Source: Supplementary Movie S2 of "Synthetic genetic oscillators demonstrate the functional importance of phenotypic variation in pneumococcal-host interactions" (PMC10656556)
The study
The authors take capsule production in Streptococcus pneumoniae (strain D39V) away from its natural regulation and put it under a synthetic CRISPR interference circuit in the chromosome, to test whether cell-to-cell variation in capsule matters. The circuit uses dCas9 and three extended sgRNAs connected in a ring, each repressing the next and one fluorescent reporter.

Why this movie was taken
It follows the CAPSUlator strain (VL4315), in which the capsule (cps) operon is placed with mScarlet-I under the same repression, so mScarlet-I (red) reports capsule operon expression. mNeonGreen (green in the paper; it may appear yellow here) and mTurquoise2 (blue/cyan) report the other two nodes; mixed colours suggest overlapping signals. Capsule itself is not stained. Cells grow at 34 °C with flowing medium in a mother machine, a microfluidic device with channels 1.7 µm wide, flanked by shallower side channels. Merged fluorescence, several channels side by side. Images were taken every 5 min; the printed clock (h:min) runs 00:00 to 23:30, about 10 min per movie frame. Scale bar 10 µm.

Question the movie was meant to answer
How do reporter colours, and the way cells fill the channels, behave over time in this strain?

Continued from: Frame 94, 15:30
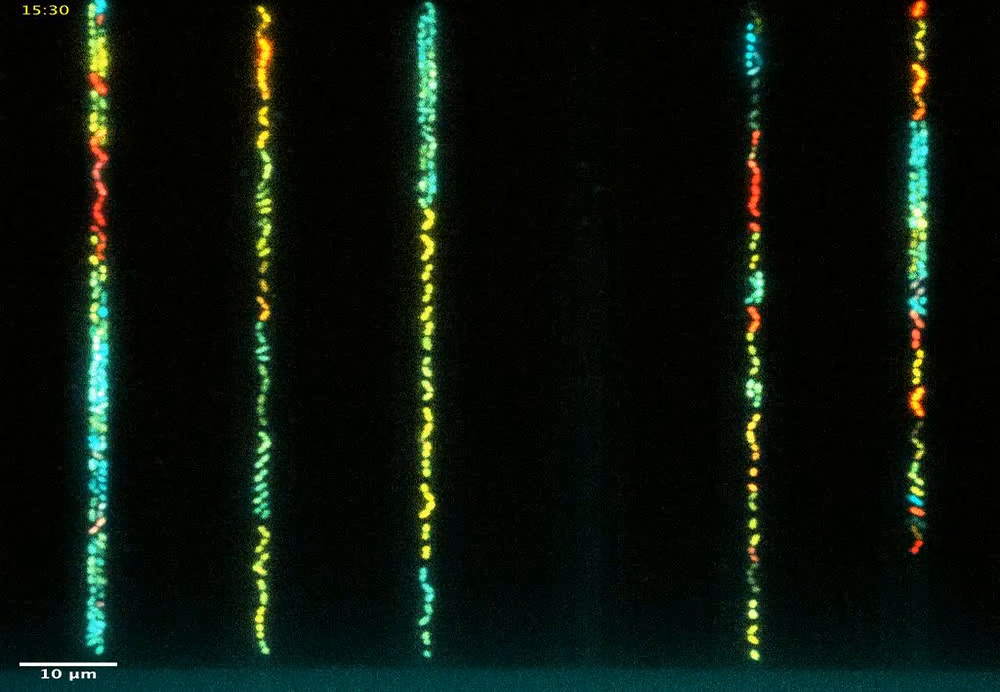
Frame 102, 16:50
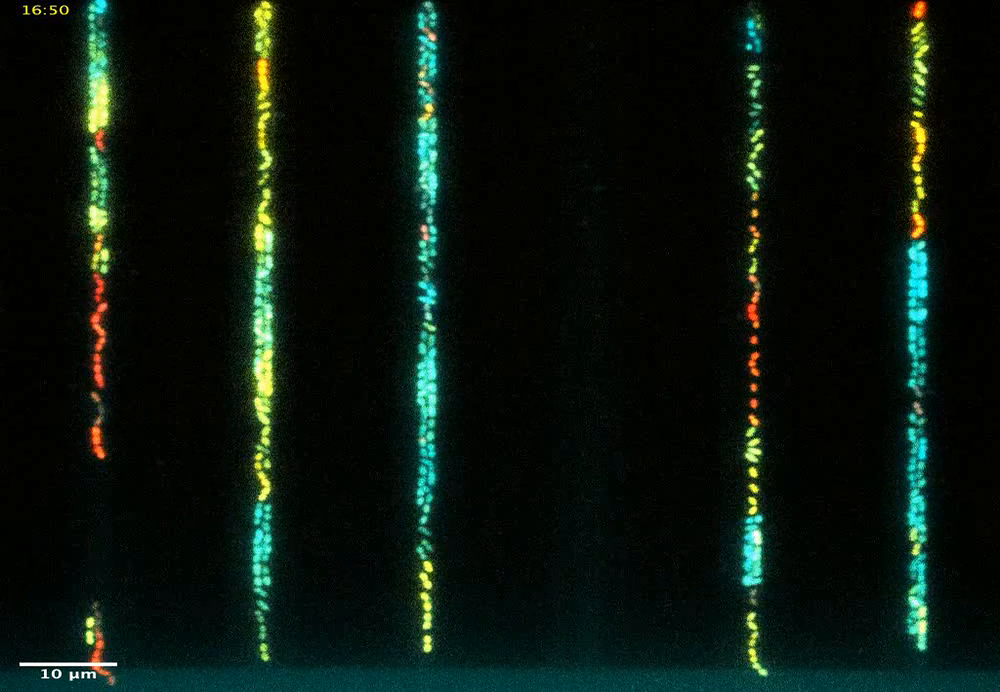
Cells that shut off cps earlier are now expanding as crowded mTurquoise2 stretches, while some of their relatives begin re-entering the capsule phase. In the rightmost channel, the doubled stretch grows from about 20 to 40 µm and reaches the mouth after most outer mScarlet-I cells are flushed out. The third channel's stretch lengthens similarly. From about 16:20, scattered cells at its deep end gain mScarlet-I and the file loosens there, so their cps nodes are probably derepressing.

In the second channel, formerly single-file mNeonGreen cells double up from about 15:50. A short run passing from mScarlet-I to mNeonGreen stays single file between this stretch and an outer doubled mTurquoise2 one, which argues against channel-wide pressure alone. The short lineage's mScarlet-I cells spread into spaced single file, consistent with capsule.

The oldest group's crowded outer cells leave by 16:50. A few mScarlet-I cells slide about 20 µm to the mouth within 10 minutes, so outflow, not growth, opened that gap.

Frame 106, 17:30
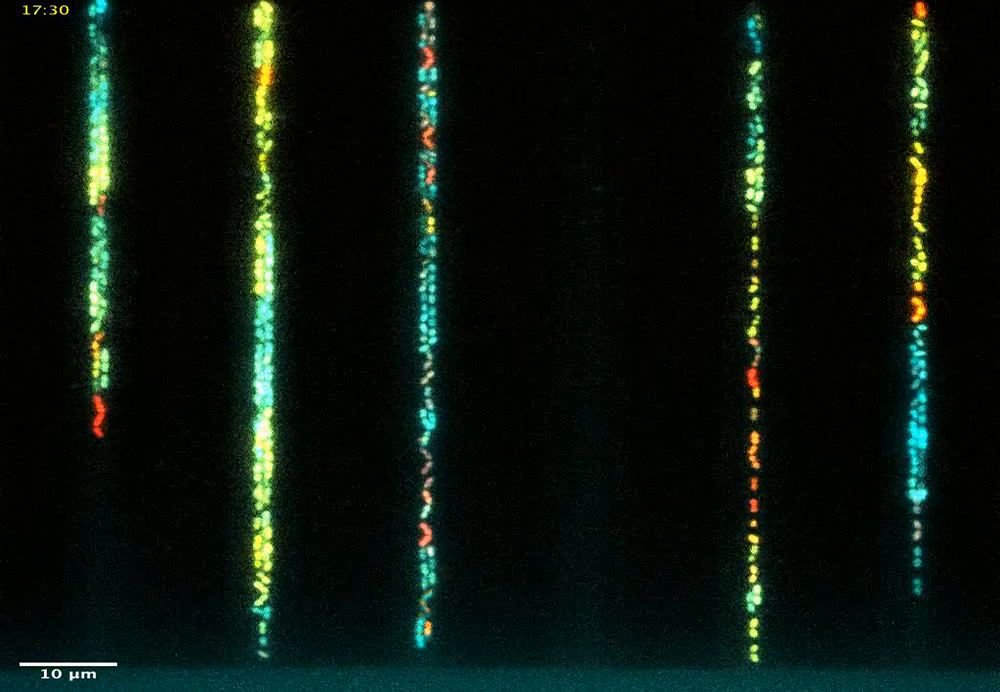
Several lineages are re-entering the capsule phase, most clearly in the third channel. Its scattered mTurquoise2-rich cells gain mScarlet-I along much of the file, so their cps nodes are probably derepressing, but far from synchronously. The newly mixed cells often form narrow runs between doubled mTurquoise2 relatives, yet some deep mScarlet-I cells still lie side by side, again suggesting that capsule recovery lags. The rightmost lineage's outer cells also gain mScarlet-I and loosen by 17:20; many then leave within 10 minutes, so outflow adds to the spacing.

In the second channel, the short mNeonGreen run that had stayed single file doubles up before its colour turns clearly towards mTurquoise2. Inherited capsule may be diluting, although pressure from growing neighbours remains possible. The short lineage's mScarlet-I cells gain mNeonGreen while remaining single file, as its deeper mNeonGreen/mTurquoise2 cells begin doubling.

The oldest group's narrow mScarlet-I chain is pushed outward, then mostly lost after 17:20, so selective washout also changes the channel's phase mix.

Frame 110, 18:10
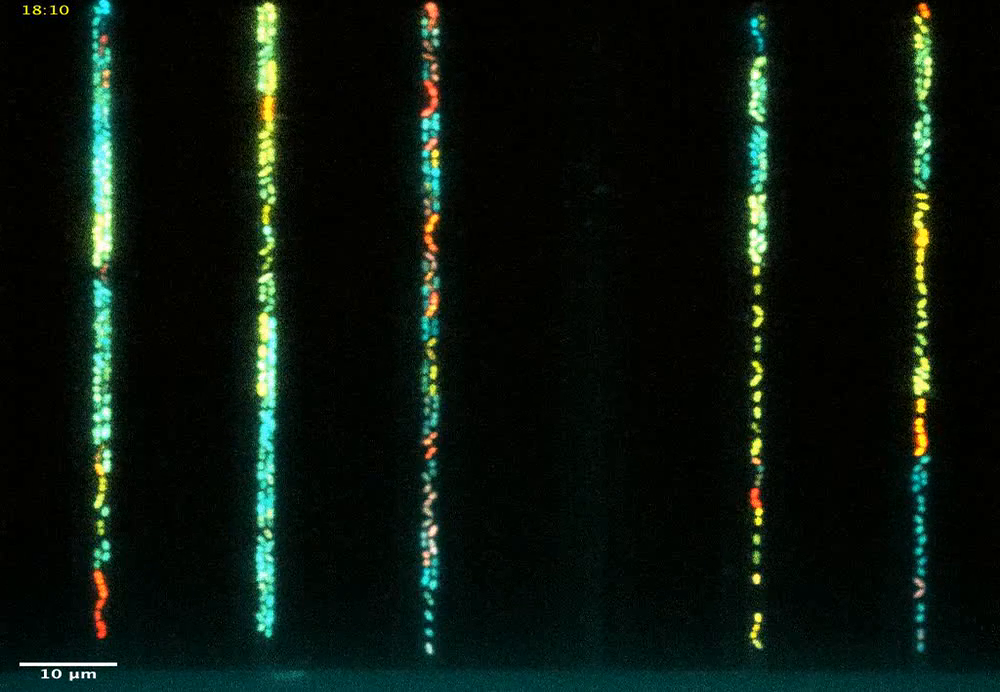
Cells in the short lineage are shutting down cps nearly together: its spaced mScarlet-I/mNeonGreen chain becomes mostly mNeonGreen-rich by 18:10 yet stays single file, again consistent with inherited capsule outlasting transcription. One mScarlet-I-rich pair keeps its phase. In the third channel, more mTurquoise2-rich cells gain mScarlet-I, including the deepest, but many still lie beside mTurquoise2 relatives, so recovery remains asynchronous.

The second channel's crowded mTurquoise2 stretch roughly doubles and reaches the mouth, probably through growth, phase change and washout of the mNeonGreen cells ahead. Paired files within it hold different phases side by side, showing that sharing a position does not synchronise them.

The rightmost lineage warns against reading packing as capsule alone. Its doubled mTurquoise2 cells stay packed until 17:50, behind a bright, wide cluster; once that cluster goes, many leave and the remaining mTurquoise2 cells become single file by 18:10. Release of an obstruction probably loosened them. In the oldest group, the outer mScarlet-I chain lengthens while staying narrow.

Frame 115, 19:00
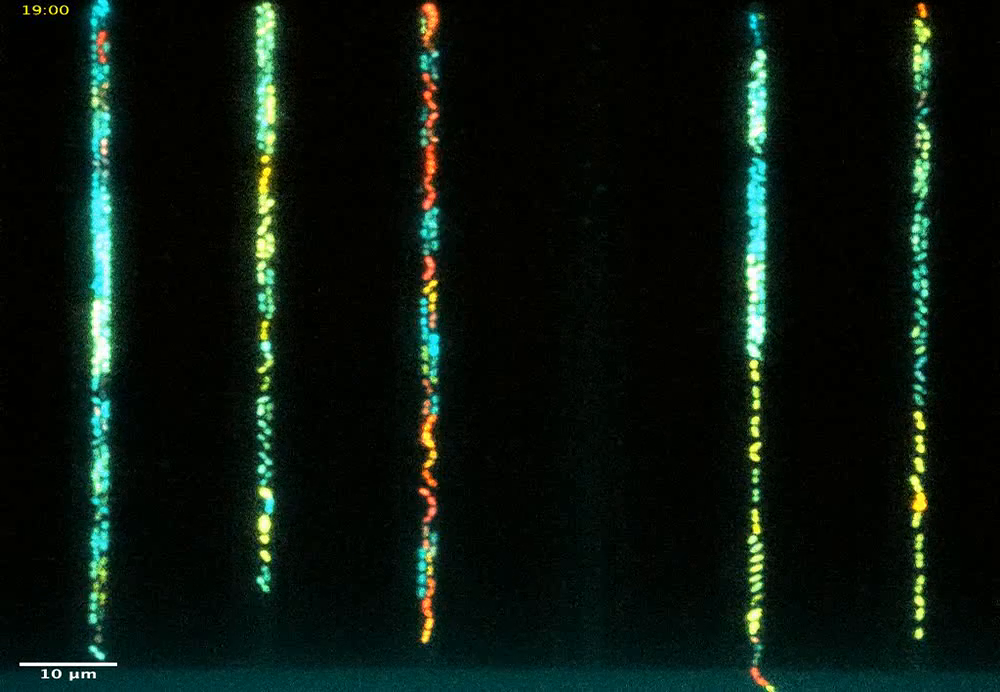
Release of crowded cells gives the sharpest change here. In the second channel, the doubled mTurquoise2 stretch stays packed to the mouth until 18:40, but most of it is gone by 18:50. The cells left behind, including mNeonGreen/mTurquoise2 ones, loosen into single or zigzag file within 10 minutes. That is too fast for capsule recovery, so outflow and pressure relief probably caused it.

Slower changes still track the circuit. In the short lineage, the doubled mNeonGreen/mTurquoise2 stretch grows from about 22 to 31 µm while the outward mNeonGreen cells remain mostly single file, some lying across the channel near the mouth. Its retained mScarlet-I pair is pushed out without turning mNeonGreen. In the third channel, mScarlet-I brightens along winding narrow runs, suggesting stronger cps transcription, yet some cells still lie beside mTurquoise2 relatives.

In the rightmost lineage, spaced mScarlet-I/mNeonGreen cells become mostly mNeonGreen-rich, as expected if cps is shutting down. The oldest group loses its outer mScarlet-I chain by 18:20, leaving mainly crowded mTurquoise2-rich cells.

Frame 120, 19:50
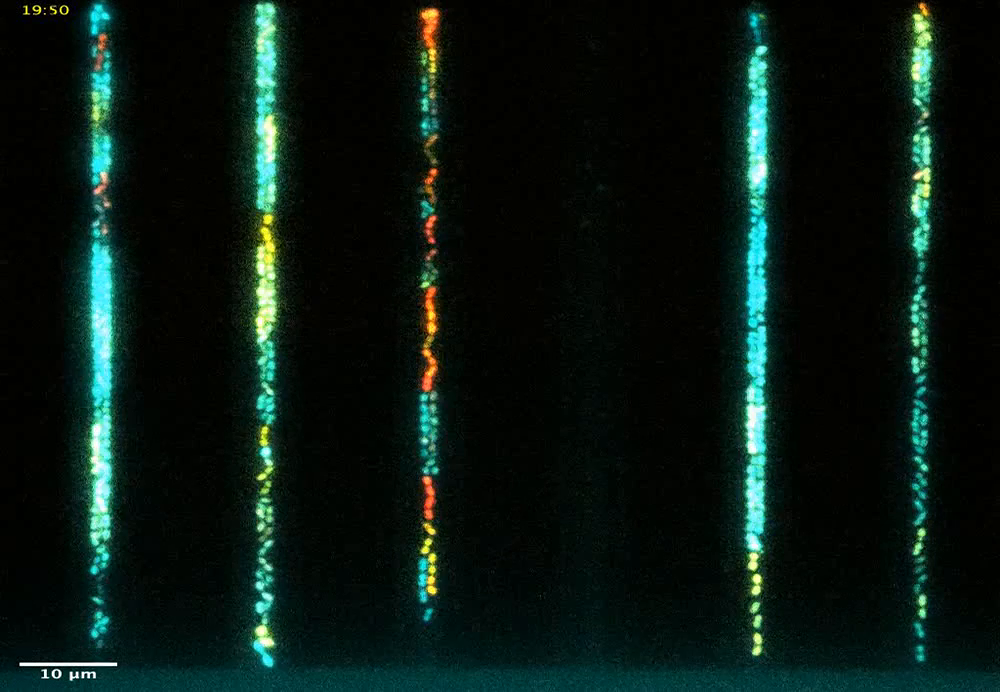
The cps-repressed cells keep gaining channel space, most clearly in the short lineage. Its doubled stretch grows from about 31 to 51 µm and turns from mixed mNeonGreen/mTurquoise2 to mTurquoise2-rich. This is gradual enough for growth, with older mNeonGreen diluting and capsule probably low. The single-file mNeonGreen cells ahead are pushed out; their outermost part, with the retained mScarlet-I pair, is swept off by 19:20.

The third channel gives the best local contrast. A dim mTurquoise2 stretch roughly doubles in length and stays two abreast, while mScarlet-I runs on both sides remain narrow. The deeper run lengthens and turns mixed, suggesting that mNeonGreen is switching on and cps shutting down.

In the second channel, deep mNeonGreen cells double up, consistent with capsule dilution. Nearer the mouth, though, cells compact after a bright, wide cluster lodges at the exit from 19:20. Obstruction probably contributes there, since their reporter phase barely changes.

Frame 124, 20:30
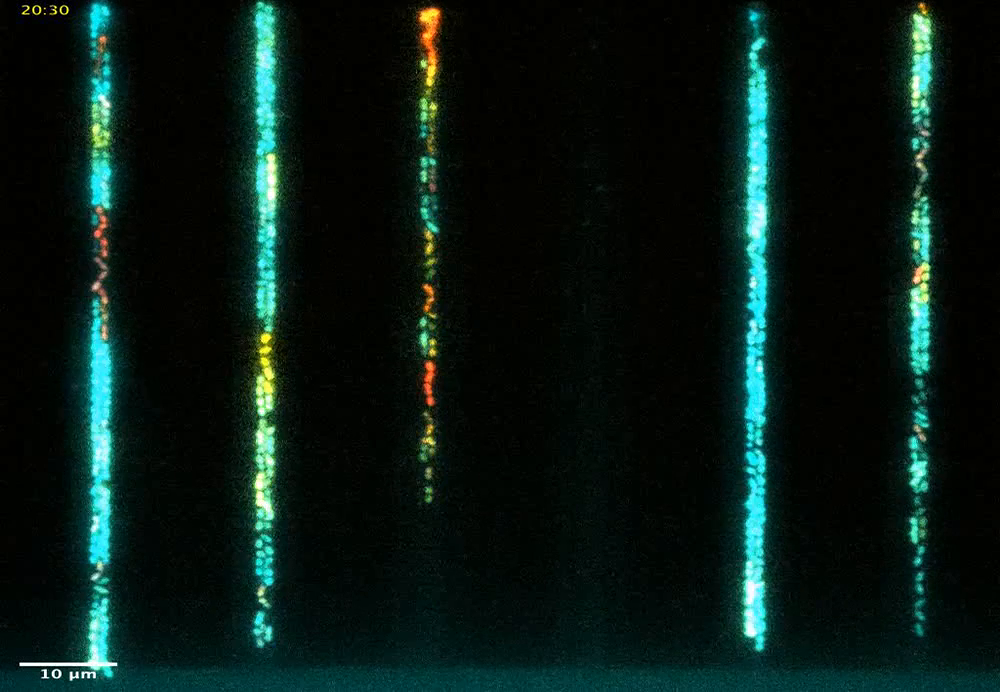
Cells low in cps expression keep expanding while capsule-phase neighbours stay narrow, best seen now in the oldest group. A run regaining mScarlet-I there lengthens from about 7 to 14 µm in winding single file, wedged between growing, doubled mTurquoise2 stretches. Its cells were probably derepressing cps, and whole-channel pressure alone would not leave them so narrow. A smaller run in the rightmost lineage behaves the same way.

The second channel offers a mechanical test. The wide cluster at its exit is gone by 20:20, yet deeper mNeonGreen and mTurquoise2 cells stay doubled, so obstruction is not needed to keep them packed; low capsule probably contributes. The short lineage loses its last mNeonGreen chain by 20:10, and doubled mTurquoise2 cells reach the mouth.

The third channel's outer mScarlet-I run and mNeonGreen cells leave by 20:10, loosening the mTurquoise2 stretch behind. That stretch and a long mScarlet-I/mNeonGreen run then vanish between 20:20 and 20:30, which is washout, not switching. Deep mScarlet-I cells gain mNeonGreen, suggesting cps shutdown.

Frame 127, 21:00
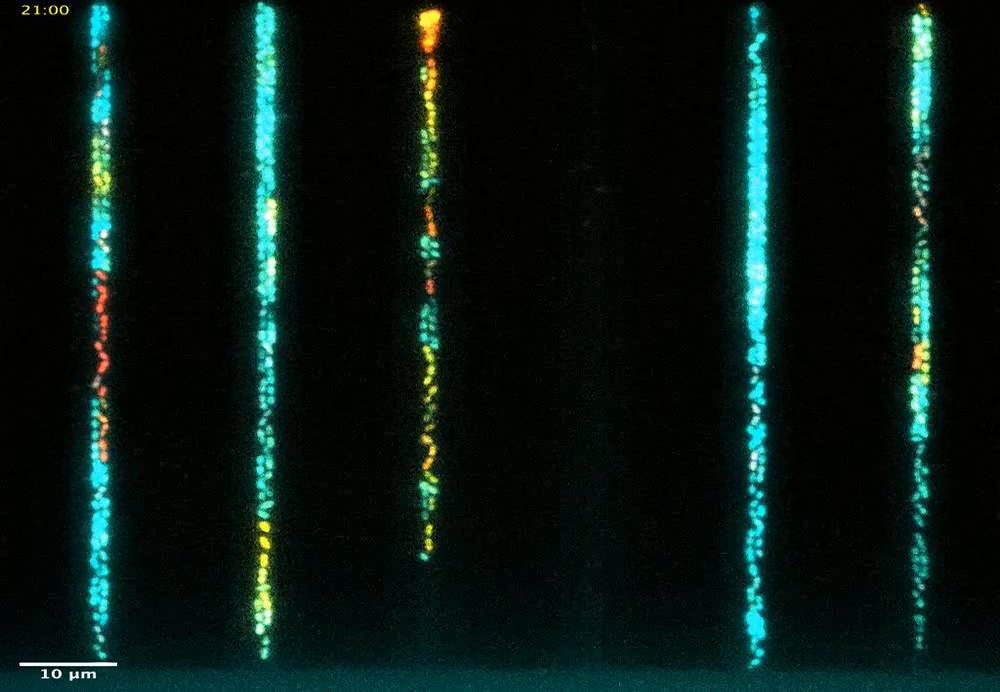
The strongest local sign of renewed cps expression is in the oldest group, where the winding mScarlet-I run lengthens from about 14 to 20 µm and its paler cells become strongly mScarlet-I-rich. Synthesis is therefore probably outrunning dilution. Most of the run stays single file, but its outer cells still lie beside an mTurquoise2 row, so packing does not separate phases perfectly.

In the second channel, growing mTurquoise2-rich relatives push the mNeonGreen run to the mouth. Its innermost cells stay spaced in single file between doubled stretches, consistent with inherited capsule.

The third channel's deep cells continue from mScarlet-I towards mNeonGreen, suggesting cps shutdown. Its outer mScarlet-I run reaches further out by 20:50 but is gone by 21:00, again washout.

The short lineage's outer mTurquoise2 cells loosen after the bright end patch leaves by 20:40. They show little mScarlet-I gain, so pressure relief is likelier than capsule recovery.

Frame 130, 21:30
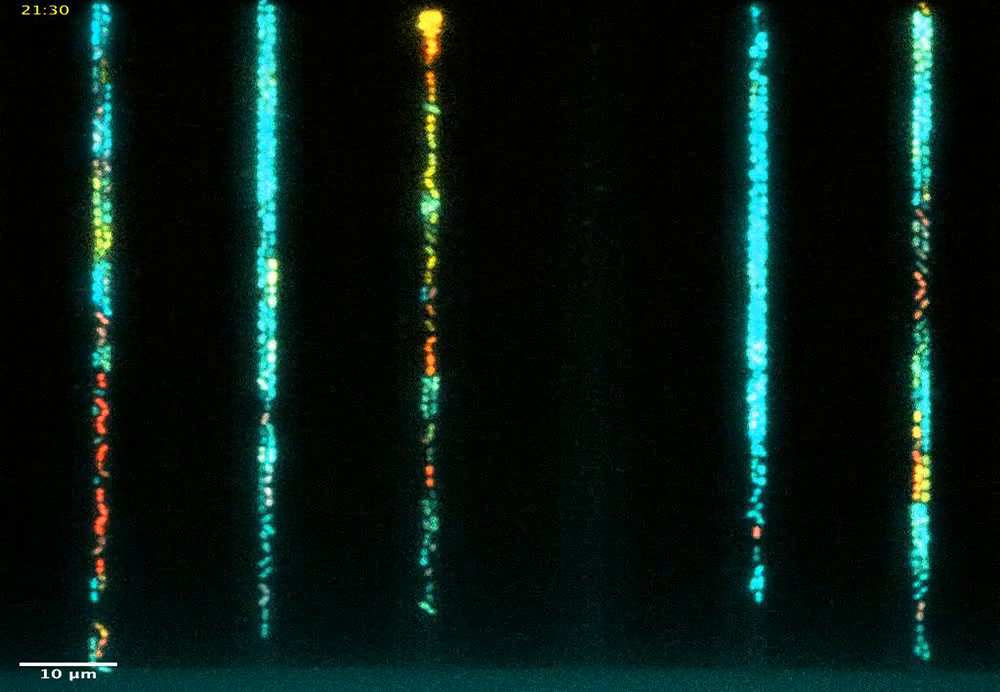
Several mTurquoise2-rich lineages are starting to derepress cps again, most clearly in the rightmost channel. There, within a dim stretch about 10 µm long, cells gain mScarlet-I and form a zigzag run that lengthens from about 2 to 5 µm, while some of the dim cells next to it and the mTurquoise2 relatives beyond stay two abreast. A bright mScarlet-I/mNeonGreen patch in the same file also lengthens, yet its cells lie two abreast. If they carry capsule, it did not keep them apart here, so reporter phase alone does not set packing.

In the oldest group, growth deeper in the file carries the winding mScarlet-I run outward by roughly 10 µm. Its outermost cells gain mNeonGreen, suggesting cps shutdown, and then separate near the mouth as most outer mTurquoise2 cells wash out.

The second channel loses its mNeonGreen run by 21:20. The mTurquoise2 cells behind loosen, and a few gain faint mScarlet-I; outflow probably explains most of that spacing. The third channel's outer mNeonGreen chain reaches the mouth, then vanishes by 21:30. The short lineage's outer cells also thin out, leaving one newly mScarlet-I-bright pair.

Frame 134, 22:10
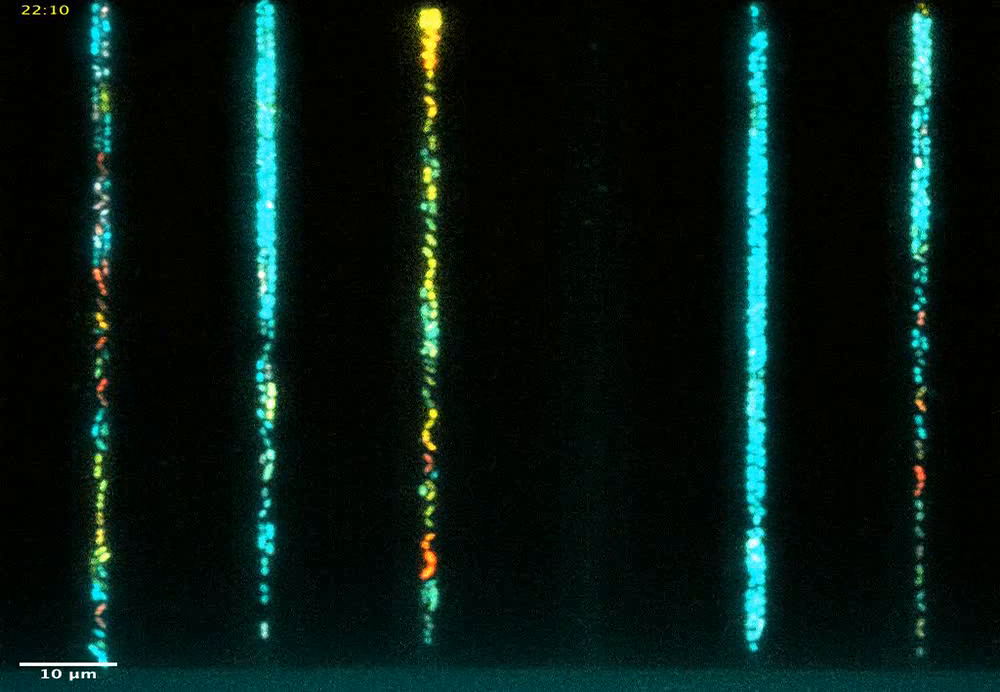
Growth and sudden washout dominate this interval, while the circuit continues slowly. In the short lineage, the crowded mTurquoise2 cells are pushed outward until they stay doubled almost to the mouth by 22:10. They show little mScarlet-I gain, so cps is probably still repressed and capsule low. The isolated mScarlet-I pair is carried out by 21:50.

The third channel gives the best evidence for lagged capsule loss. A small mNeonGreen/mTurquoise2 patch grows gradually from about 2 to 6 µm and doubles up, while more mNeonGreen relatives on both sides stay mostly single file. A winding mScarlet-I run further out stays narrow as it moves outward.

The rightmost lineage's two-abreast mScarlet-I/mNeonGreen patch reaches the mouth by 22:00 and is gone by 22:10. mTurquoise2 cells behind it then thin to single file, too fast for capsule recovery. The oldest group likewise loses its mScarlet-I run, and its doubled mNeonGreen patch loosens within 10 minutes. Deeper mixed cells there gain mScarlet-I, suggesting cps derepression.

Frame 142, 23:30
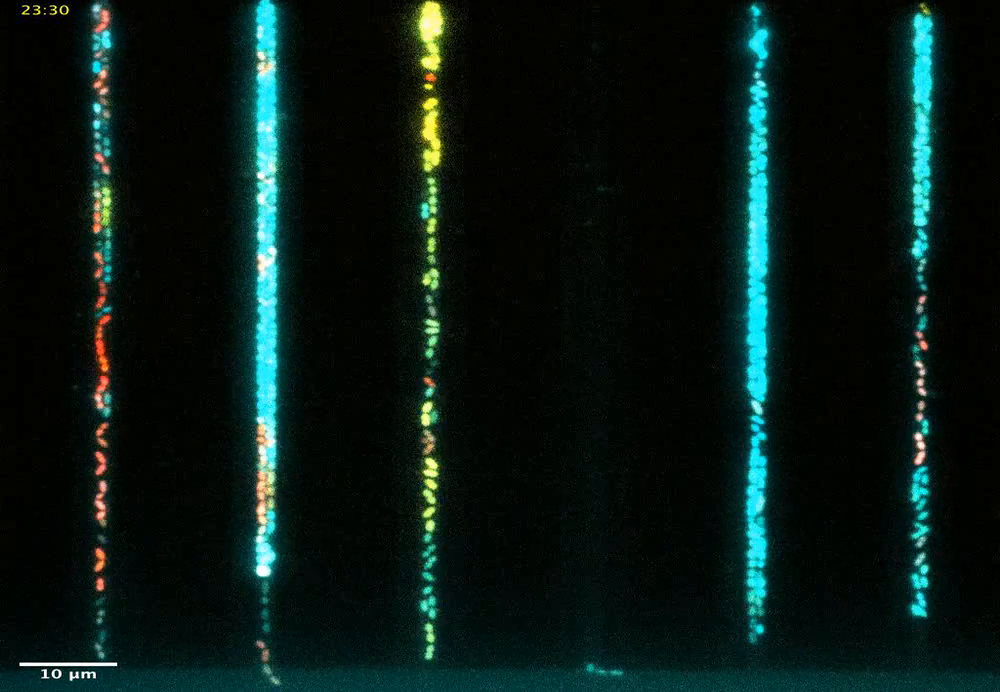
Many lineages are re-entering the capsule phase as the movie ends, and they show again that cps expression and packing are linked but not locked together. In the first channel, mixed cells brighten into long mScarlet-I-rich runs, so cps transcription is probably outrunning dilution. The outer runs are narrow, but deeper mScarlet-I cells still lie beside mTurquoise2 or mNeonGreen relatives.

The second channel shows this exception best. Its mScarlet-I cells grow into a row about 11 µm long beside an mTurquoise2 row. Capsule recovery may lag, or the swollen, bright cell leading the doubled file outward may keep it compressed.

In the rightmost channel, newly mScarlet-I-bright cells sit two abreast at 23:00 but in single file by 23:20, where outflow could help separate them. The third channel's deep cells finish turning mNeonGreen, while its doubled mixed patch washes out. The short lineage stays mTurquoise2-rich, yet loosens after outer cells leave.

Over 23.5 h the ring keeps turning, asynchronously; packing reflects lagged capsule plus mechanics.

